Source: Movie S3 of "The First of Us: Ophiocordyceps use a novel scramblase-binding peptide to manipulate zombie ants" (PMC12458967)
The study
The authors use the nematode Caenorhabditis elegans as a stand-in host to test what a small secreted fungal peptide, labelled SBP, does to an animal's behaviour, and compare this with loss of the worm gene scrm-1, which encodes a phospholipid scramblase.

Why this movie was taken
It shows crawling worms as seen by the tracking software, one worm per panel, chosen as the median of its group by a body-posture measure. Left column control, right column treatment. Rows from top: worms fed SBP-expressing bacteria versus empty-vector bacteria; worms expressing SBP themselves versus worms expressing GFP; scrm-1 knockout (Δ, strain CU2904) versus wild type; scrm-1 RNAi knockdown by feeding (∇) versus GFP RNAi. The red line is the computed body midline, not a fluorescent marker. Turns and worm collisions were removed; panels that are black at times probably reflect this (the available legend is cut off). Frame interval, playback speed and scale are not stated.

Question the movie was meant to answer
How does the body posture and crawling movement of treated worms compare with that of their controls in each row?

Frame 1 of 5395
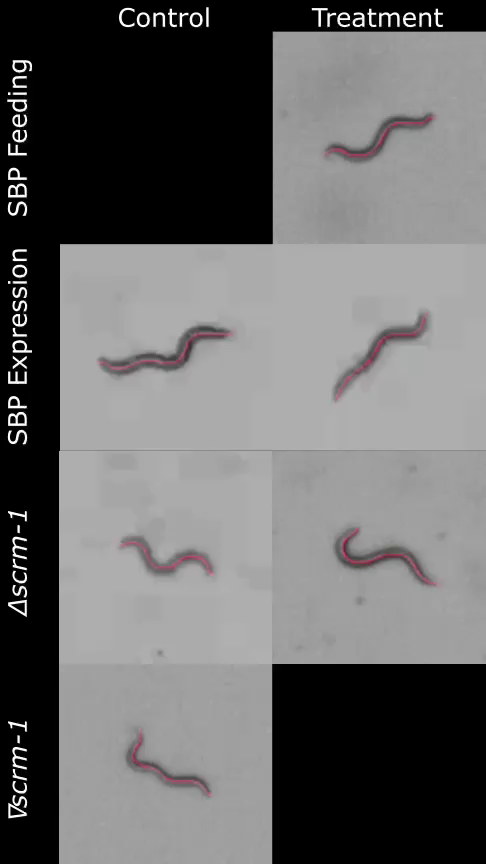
Each panel holds a *C. elegans* adult or near-adult (stage not stated) that crawls by passing dorsoventral bends along its body. In this species, cholinergic motor neurons contract body-wall muscle on one side while GABAergic neurons relax the opposite side. Stretch feedback between neighbouring segments carries each bend backward, and its push against the surface drives the worm forward. Posture therefore reads out nerve-muscle coordination. The experiment asks whether fungal SBP, eaten or made by the worm itself, alters that coordination, and whether losing SCRM-1, a scramblase that moves lipids such as phosphatidylserine between membrane leaflets, has a similar effect. How either would reach the motor circuit is not shown here.

All six visible worms hold alternating bends, so muscle on both sides can contract, in treated animals too. The wild-type worm carries a fairly even wave, whereas the *scrm-1* knockout curls one end into a deep hook. The SBP-expressing worm is nearly straight along one half, but its GFP control also has a shallow stretch, and the GFP-RNAi worm bends sharply near one end. These could be passing phases of a normal wave, a head swing or the start of a turn. The SBP-feeding control and *scrm-1* RNAi worms are absent, so those rows cannot yet be compared, and one frame cannot show speed or direction.

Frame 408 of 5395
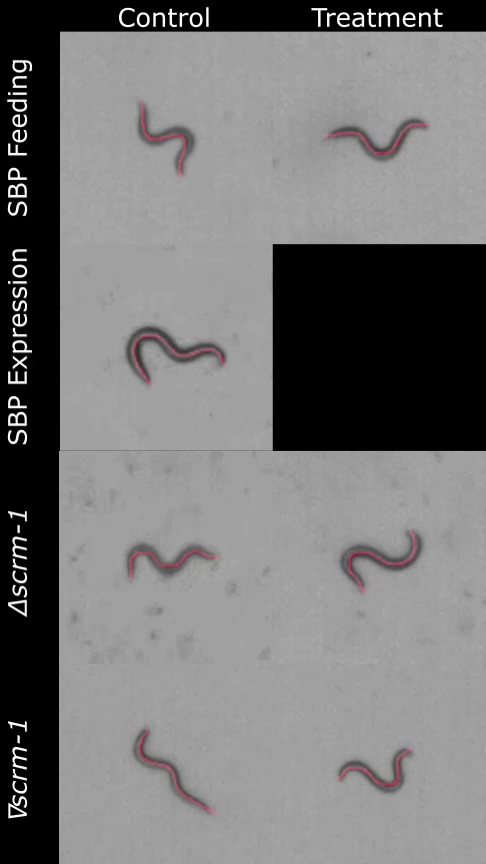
The motor circuit keeps re-forming bends in every worm, so the postures flagged at the start were passing phases, not fixed contractions. The *scrm-1* knockout lost its hook, opened into a shallow curve and is now a deep S. The SBP-expressing worm folded sharply where it had been straight, then flattened again before dropping out. Body-wall muscle on both sides can therefore still contract and relax in these animals.

The clearest contrast is bend depth. The wild-type worm folds its bends more tightly for its length, while the knockout bends about a sixth less sharply and is about a fifth longer, so its bends look wider apart without being so per body length. The knockout also cycles faster, roughly 34 frames per bend cycle against about 52, so its rhythm generator is not slowed. The wild type crawls steadily one way, advancing over three body lengths past marks on the agar. The SBP-fed worm bends slightly less tightly than its control. The RNAi row does not match the knockout, as the knockdown worm is the more tightly bent one. The GFP worm has curled deeply too, perhaps around a turn. Removed turns may hide the strongest bends.

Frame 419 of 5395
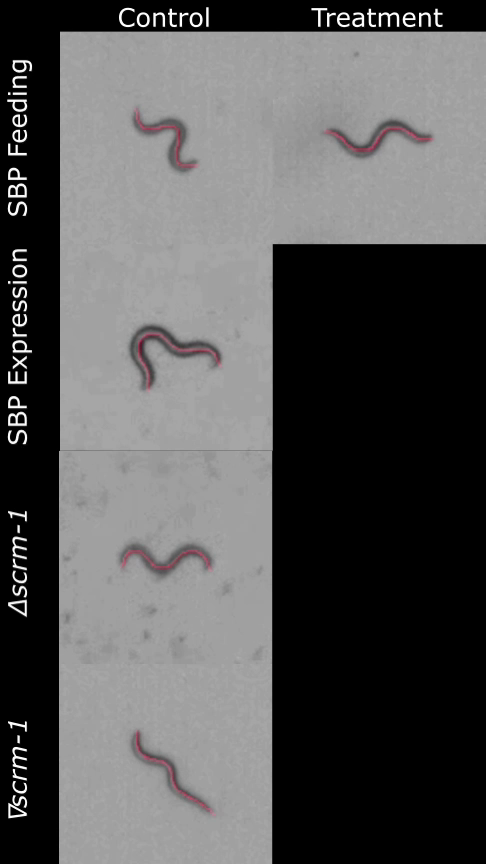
The SBP-fed worm is passing a bend along its body: its central bend and the opposite bend beside it move together toward the same end by roughly a third of a wavelength. Neighbouring segments are therefore still handing contraction on in sequence, so SBP in the diet has not abolished wave propagation in this animal. Its empty-vector control does the same, adding a new bend at one end while the older bends move along. The control remains the more tightly folded of the two, which fits the earlier contrast.

The wild-type, GFP and GFP-RNAi worms change less, mainly at their ends, probably through head or tail swings or slower waves. Both *scrm-1* worms drop out almost at once after the last frame, leaving only their controls. The knockout's deep S may have been excluded as a turn, but losing both together could equally be a tracking or editing cut, so it says nothing about paralysis.

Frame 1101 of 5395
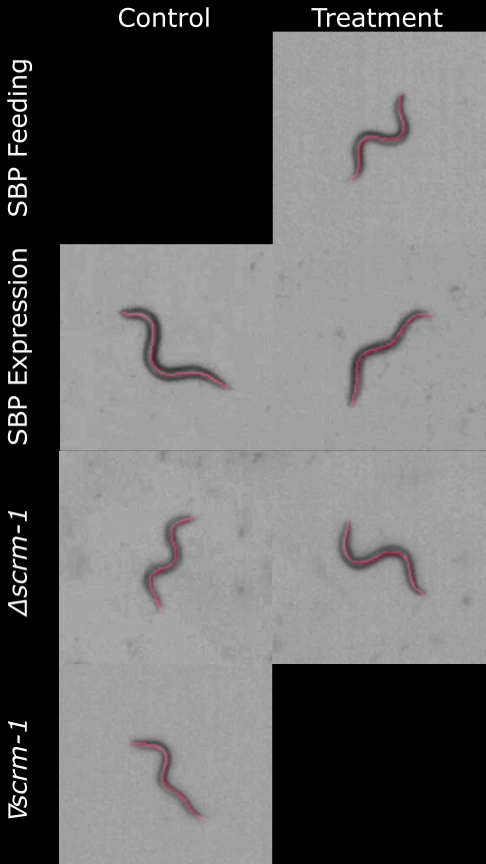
The *scrm-1* knockout's motor circuit is still generating alternating bends. The worm returns after its gap and passes through shallow arches, an almost stretched pose and a deep central fold before its present S, so losing the scramblase has not paralysed it. The depth contrast persists: the wild-type worm carries regular, tight bends, while the knockout's are shallower for its length. Its bends are also set wider here, which they were not before, so spacing varies within one animal. The knockout can still fold deeply, so muscle weakness alone fits poorly; gait or body size may contribute.

The *scrm-1* RNAi worm ranges from several tight bends to almost straight before dropping out, and still does not consistently resemble the knockout; partial knockdown could explain this. Its GFP-RNAi control hardly travels after its return, swinging one end while the rest shifts little, so a worm without treatment can also dwell in place. The SBP-fed worm now folds about as compactly as its control did earlier, weakening that contrast. The GFP worm's deep curl has resolved, as a turn would. The SBP-expressing worm often bends shallowly but is about 15% shorter than its GFP control, so body size may complicate that comparison.

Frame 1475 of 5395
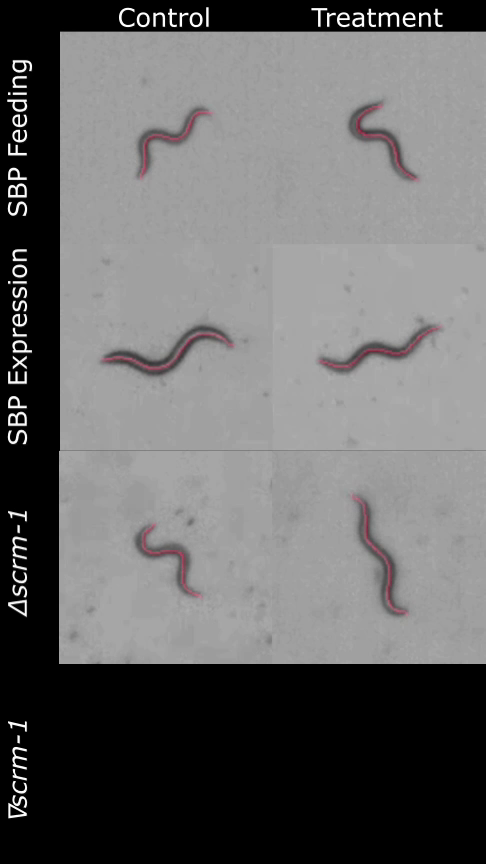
The SBP-expressing worm's motor circuit runs a complete reorientation. The worm is backing up, by most of a body length, with bends now passing in the opposite direction. It coils tightly and is lost, returns folded into a hairpin, then settles back into low-amplitude waves and crawls off on a new heading. *C. elegans* is known for this reversal–turn–forward sequence (PMC4653917), so self-made SBP has not removed it. The worm's usual flatness therefore fits weaker bending during regular undulation better than an inability to bend. Its GFP control also curls sharply at one end before resuming longer, smoother waves, so such bends are not specific to SBP.

The feeding contrast, which I called weakened last time, reappears: the returning control packs in several tight bends, while the SBP-fed worm is often more extended, though it still hooks one end. The *scrm-1* knockout goes from a deep S to a stretched wave as it crawls about two body lengths without reversing; the wild type stays compact. The RNAi pair runs the other way. The control lies nearly straight and almost still for a while, moving mainly one end, and the knockdown worm is deeply curved, so partial knockdown does not reproduce the knockout here.

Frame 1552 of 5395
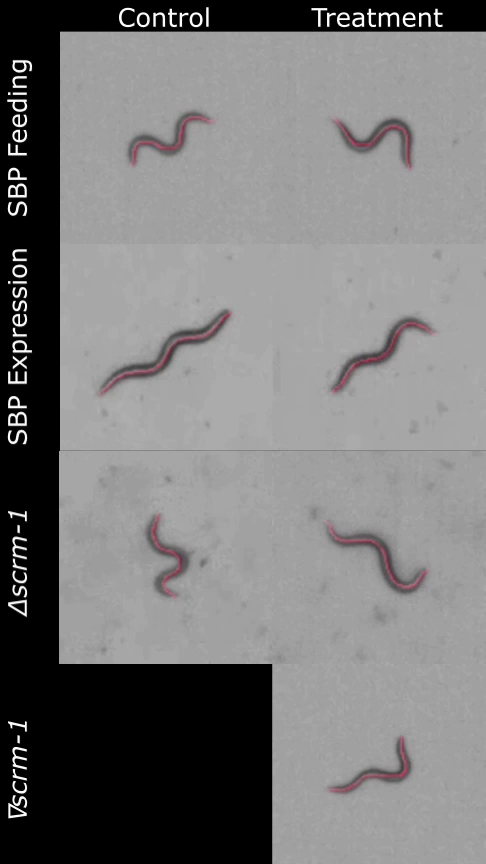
The SBP-expressing worm is passing a full bend along its body. It curves sharply at one end, then carries that contraction through the midbody to the far end while new curvature forms behind it, and it advances by about four-fifths of its length. Self-made SBP has therefore not blocked segment-to-segment coordination. My earlier idea of weaker bending during its regular undulation now looks too strong: this bend is deep, while the GFP control swings one end sharply and then flattens into a stretched wave, travelling less far.

The SBP-fed worm releases its end hook, extends, and folds deeply near its opposite end, so that hook was also temporary. Its control keeps several compact bends, swinging one end back and forth repeatedly, as in ongoing undulation, and travels furthest of all.

The *scrm-1* knockout goes from stretched back to a long, deep S while crawling forward. The wild type, absent for most of the interval, returns with more sharply curved bends, so the depth contrast persists, while spacing per body length is nearly the same. The RNAi knockdown worm reappears with a shallow wave and then bends one end steeply, but has no visible control for comparison.

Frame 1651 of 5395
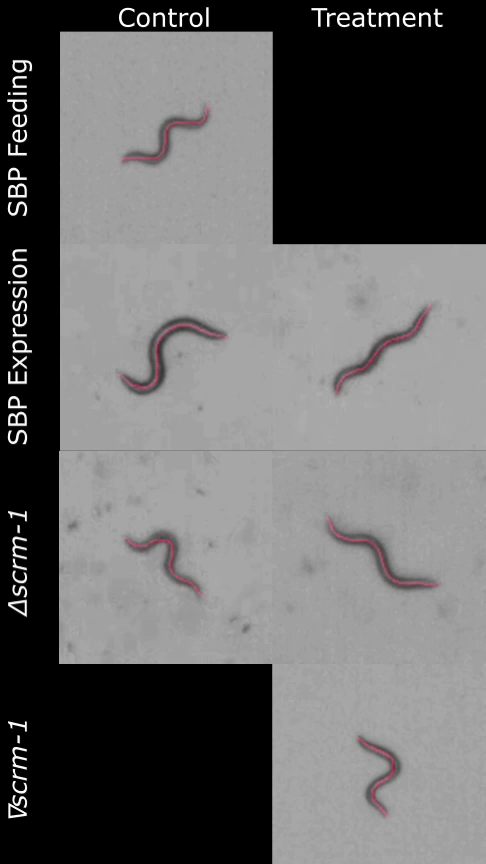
The SBP-expressing worm turns its undulation into steady travel. Agar marks drift past by about one body length while shallow waves pass and one end swings from side to side. The blunter end leads, so this is probably forward crawling. Its waves have flattened again, but they still generate thrust.

Several other worms instead switch into reverse. The GFP control throws its body into a long, deep S as it backs up by nearly half a body length, ending close to where it began. The knockout's similar S is therefore not specific to losing *scrm-1*; it keeps that broad S while crawling forward, and begins to back up only at the end. The SBP-fed worm also changes direction: its bends run the other way as it retreats by about half its length, then one end curls tightly and it disappears, probably excluded as a turn. The knockdown worm's bend shifts toward one end and then runs back, as a reversal would. Reversal commands thus work in control and treated worms alike.

The wild type crawls on with slightly shallower bends, then folds again near one end. The empty-vector control keeps undulating and travels furthest.

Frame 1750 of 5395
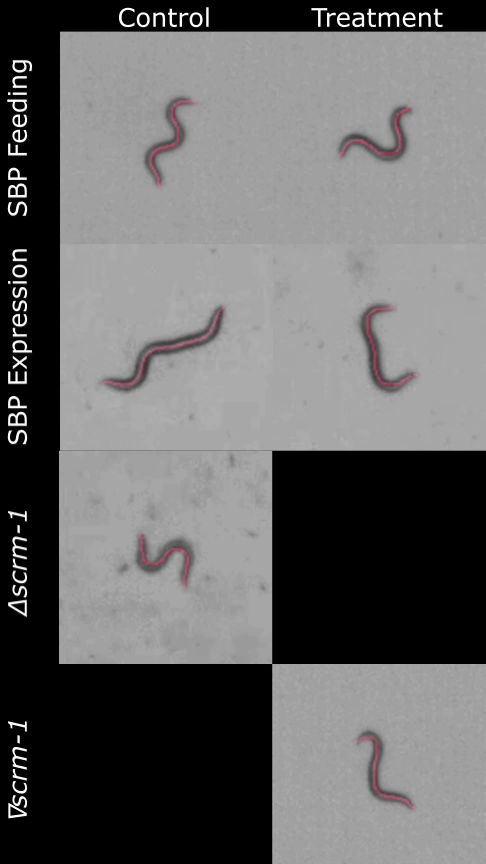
The *scrm-1* knockout's motor circuit is driving a reversal. Deep arches form at its narrower end, which trailed during a long crawl before this, and run toward the blunter end, while agar marks show the worm sliding tail-first by about two-thirds of its length. It then drops out, probably as the turn that often follows a reversal. Losing the scramblase thus leaves wave propagation and thrust intact in the backward circuit too, although its bends slip more against the agar than the wild type's. The knockout also briefly fits about three bends.

The SBP-expressing worm backs up slightly, then makes a deep one-sided bend that passes from its probable head almost to the other end, swinging its body onto a new heading before it crawls forward again. Its GFP control ends its reversal and unfolds into a stretched wave, then barely creeps forward, so at this moment the control is the less active of the two.

The SBP-fed worm returns from its tight curl with alternating bends that switch sides and crawls. The knockdown worm's long, straight midbody now resembles the knockout, but without a control.

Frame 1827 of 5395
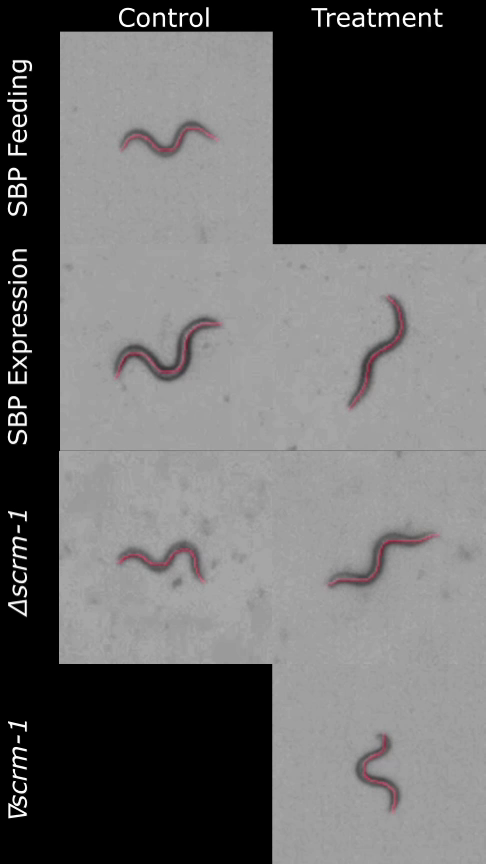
The wild-type worm is crawling efficiently: each bend stays almost fixed against marks on the agar while the body slides through it by roughly half a body length. New bends form at the leading, blunter end, so that is probably the head. Body-wall contraction is thus handed backward about as fast as the worm advances, giving thrust with little slip, as known for *C. elegans* on agar. The knockout returns late, now moving forward again, straightens a hooked end and settles into two long bends beside the wild type's three shorter ones; its longer body accounts for part of that difference.

The SBP-expressing worm reverses its whole-body curve while crawling forward. A bend on the opposite side enters at one end and travels along the body, another follows, and the resulting broad C opens into a shallow wave, so muscle on both sides still contracts in sequence. Its GFP control goes from stretched to deeper waves because it backs up again, and its back-and-forth steps nearly cancel.

The knockdown worm crawls forward, then reverses, folds compactly and drops out, so its resemblance to the knockout was passing. The SBP-fed worm drops out as one end hooks, probably excluded as a turn.

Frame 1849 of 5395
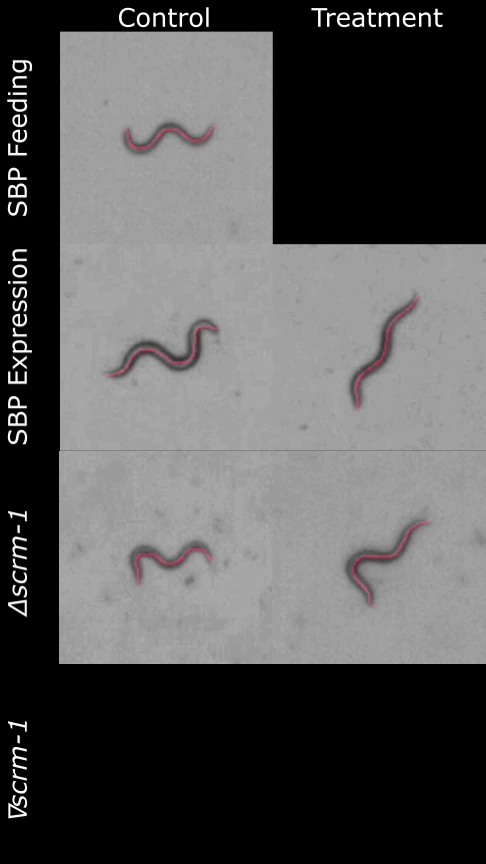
The forward-crawling circuit is running in most control and treated worms, so treatment has not removed the basic rhythm. In the empty-vector control, a new bend forms at the leading end and older bends pass tailward over about half a cycle or more, staying nearly fixed to a mark on the agar as the worm advances about two-fifths of its length. The wild type does the same over a shorter distance.

The *scrm-1* knockout hooks its probable head end and carries that bend backward as it deepens, probably steering its crawl. It completes more of a cycle than the wild type in the same time, so bend initiation is not slowed, but its bends are shallower for its length and it gains little extra ground, as though more of each wave slips.

The SBP-expressing worm's C-shaped bend runs off one end while a shallow bend forms at the other, so it still completes waves at low amplitude as it advances. Its GFP control bends about twice as sharply while finishing a short reversal, so the two are not doing the same thing. The knockdown worm drops out from its tight fold, perhaps excluded as a turn; neither the RNAi nor the feeding pair can be compared.

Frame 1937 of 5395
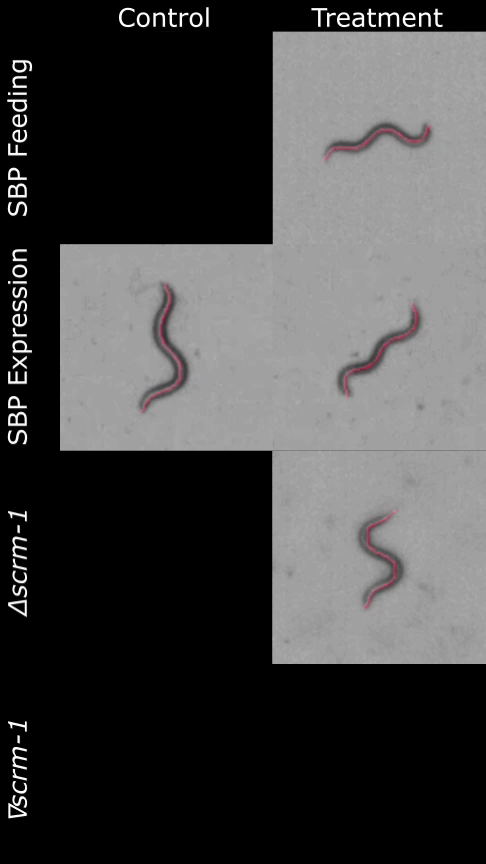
The GFP control's motor circuit carries out a deep turn. One side of the body contracts into a hairpin that passes from the leading end almost to the tail, and the worm leaves on a heading roughly at right angles to its old one, then resumes a broad wave. A faint track beside its trailing end supports forward travel. Its panel blanks twice during this, so the turn filter probably catches only part of the manoeuvre.

The empty-vector control crawls forward, then backs up by about a fifth of its length. It slides back through bends that stay fixed to agar marks, nearly restoring an earlier posture. It then drops out; in *C. elegans*, reversals often precede turns.

The SBP-fed worm swings its head from side to side and sends bends tailward while gradually changing heading. The SBP-expressing worm keeps shallow waves going without a comparable turn. The *scrm-1* knockout passes from about three shallow bends through a deep C to a two-bend S, so its bend spacing varies within one animal. Its wild-type control and the RNAi pair are absent.

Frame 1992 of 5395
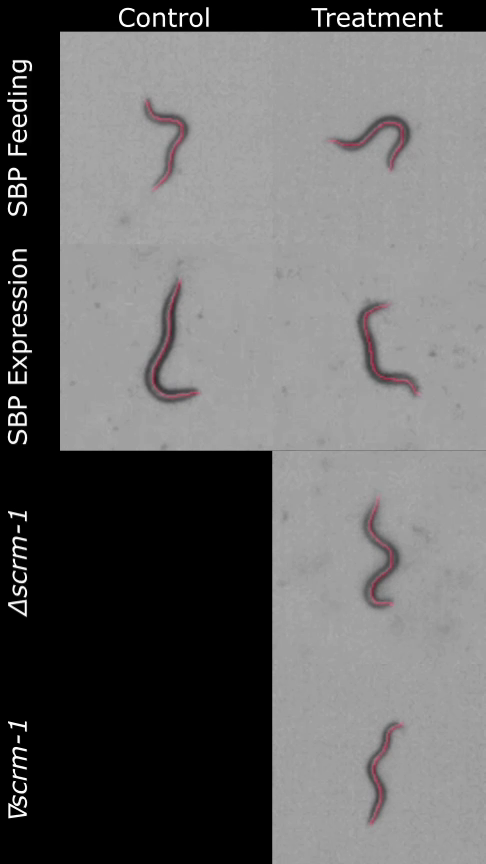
The SBP-expressing worm's motor circuit carries out a broad turn while crawling forward. A one-sided contraction forms at its probable head end, deepens and passes through the midbody toward the other end, while the probable head swings onto a heading roughly at right angles to the old one. The missing turn I noted last time was therefore only a passing difference from the GFP control. That control sends bends tailward, flattens, then hooks its leading end deeply, possibly starting another turn.

The empty-vector control returns and resumes forward crawling: new bends arise at its leading end as an agar mark drifts back by about a quarter of a body length. The SBP-fed worm briefly slides back along its own track, a short reversal, then moves forward again and swings one end across into a deep arch.

The *scrm-1* knockout passes a little over one cycle of bends toward its trailing end and advances by about two-fifths of its length, so wave propagation remains intact. Its wild-type control returns briefly with somewhat tighter folds at much the same spacing per body length, so depth rather than spacing still separates them. The knockdown worm reappears shallowly bent, without a control.

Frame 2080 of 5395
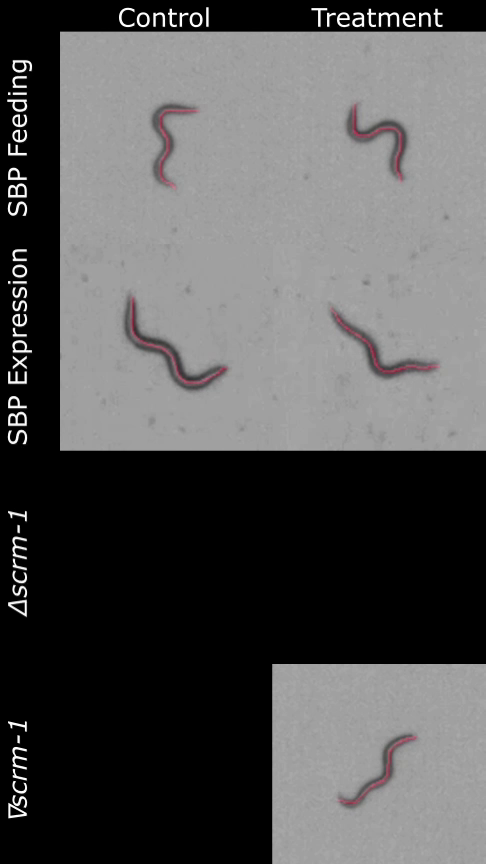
The *scrm-1* knockdown worm's motor circuit steers it through a large turn while its wave keeps running forward. A bend forms at the probable head, passes to the opposite end, and a second, deep bend toward the same side follows. Opposite-side bends are weaker, so the body axis swings by more than a right angle before balanced waves return. Biased contraction of dorsal or ventral muscle probably drives this. Partial loss of the scramblase has not stopped steering here, although its control is absent.

The GFP control completes the turn its head hook suggested: that bend travels to the tail, leaving the worm on an oblique heading with renewed alternating waves. The SBP-expressing worm instead flattens after its turn, crawls forward with shallow bends, then swings its probable head. It bends less deeply than the control here, but the control is turning for much of the time, so this is not a like-for-like comparison.

The SBP-fed worm stretches, then refolds into an S as compact as its control's earlier folds, weakening that contrast; at the end both worms in this row begin to slide backward. The knockout drops out almost immediately, leaving its row uninformative.

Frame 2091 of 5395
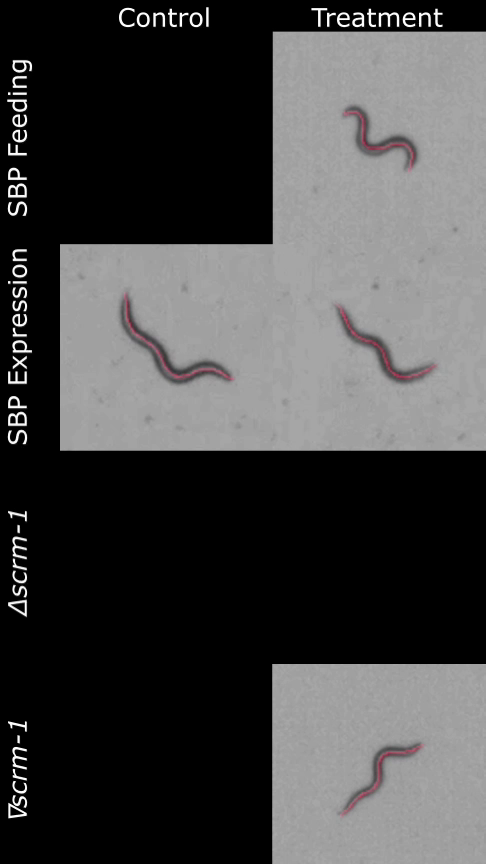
The motor circuit switches from forward to backward crawling in both SBP-row treated worms. In the SBP-fed worm, the two main bends now travel toward the end that was leading, while a new hook forms at the opposite, formerly trailing end. A speck on the agar shows it sliding tail-first by more than a tenth of its length, so the backward wave is producing thrust at once.

The SBP-expressing worm stops advancing and begins to slide back a little, as its deep bend shifts toward its probable head. Its GFP control instead inches forward. Reversing is not peculiar to SBP, since GFP and empty-vector controls have reversed too. In this species the switch comes from premotor interneurons that select between forward and reverse motor-neuron classes; these worms can evidently still use both. The SBP-expressing pair now bend to similar depth, so the amplitude difference looks phase-dependent.

The knockdown worm keeps moving forward as its end hook straightens and neighbouring bends shift toward it, probably the same cycle. The empty-vector control drops out with one end sharply bent, possibly a filtered turn. The knockout row stays absent.

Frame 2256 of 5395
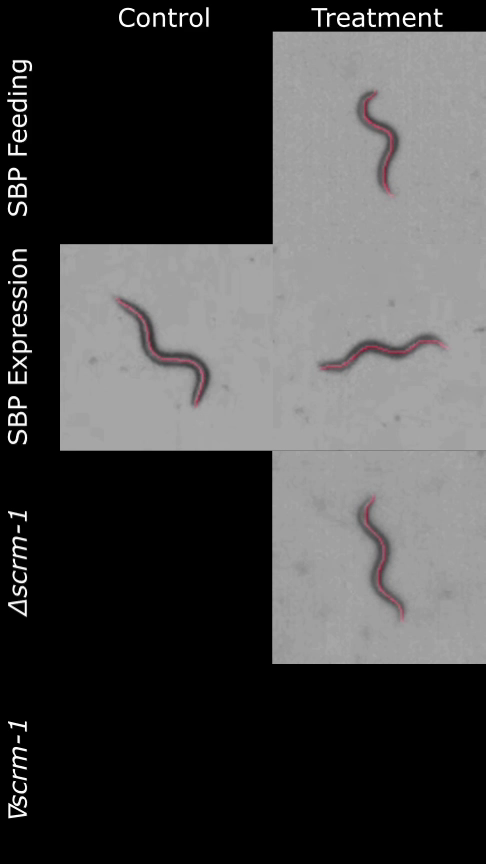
Three treated worms carry their reversals into reorientation. The SBP-expressing worm backs up by over half its length, folding the end that trails during forward crawling ever more deeply, and drops out. It returns with one end still hooked, then crawls forward in shallow waves on a new heading. The SBP-fed worm backs up by about four-fifths of its length, vanishes, and returns later on a different heading. The knockdown worm also reverses briefly just before it drops out. Reversal, deep turn and fresh forward run are a known *C. elegans* sequence (PMC4653917), so the turn filter has probably removed its middle step here, and both SBP-treated worms still link it together.

The *scrm-1* knockout settles into a steady undulation. After returning in a fairly deep S, it repeatedly re-forms about three bends that grow shallower, while its body axis turns gently and it advances by more than a body length. No wild-type worm is present to compare.

The GFP control keeps passing bends along an almost constant heading, but gains only about half a body length. Its bends are slightly deeper than those of the SBP-expressing worm, though turning complicates that comparison.

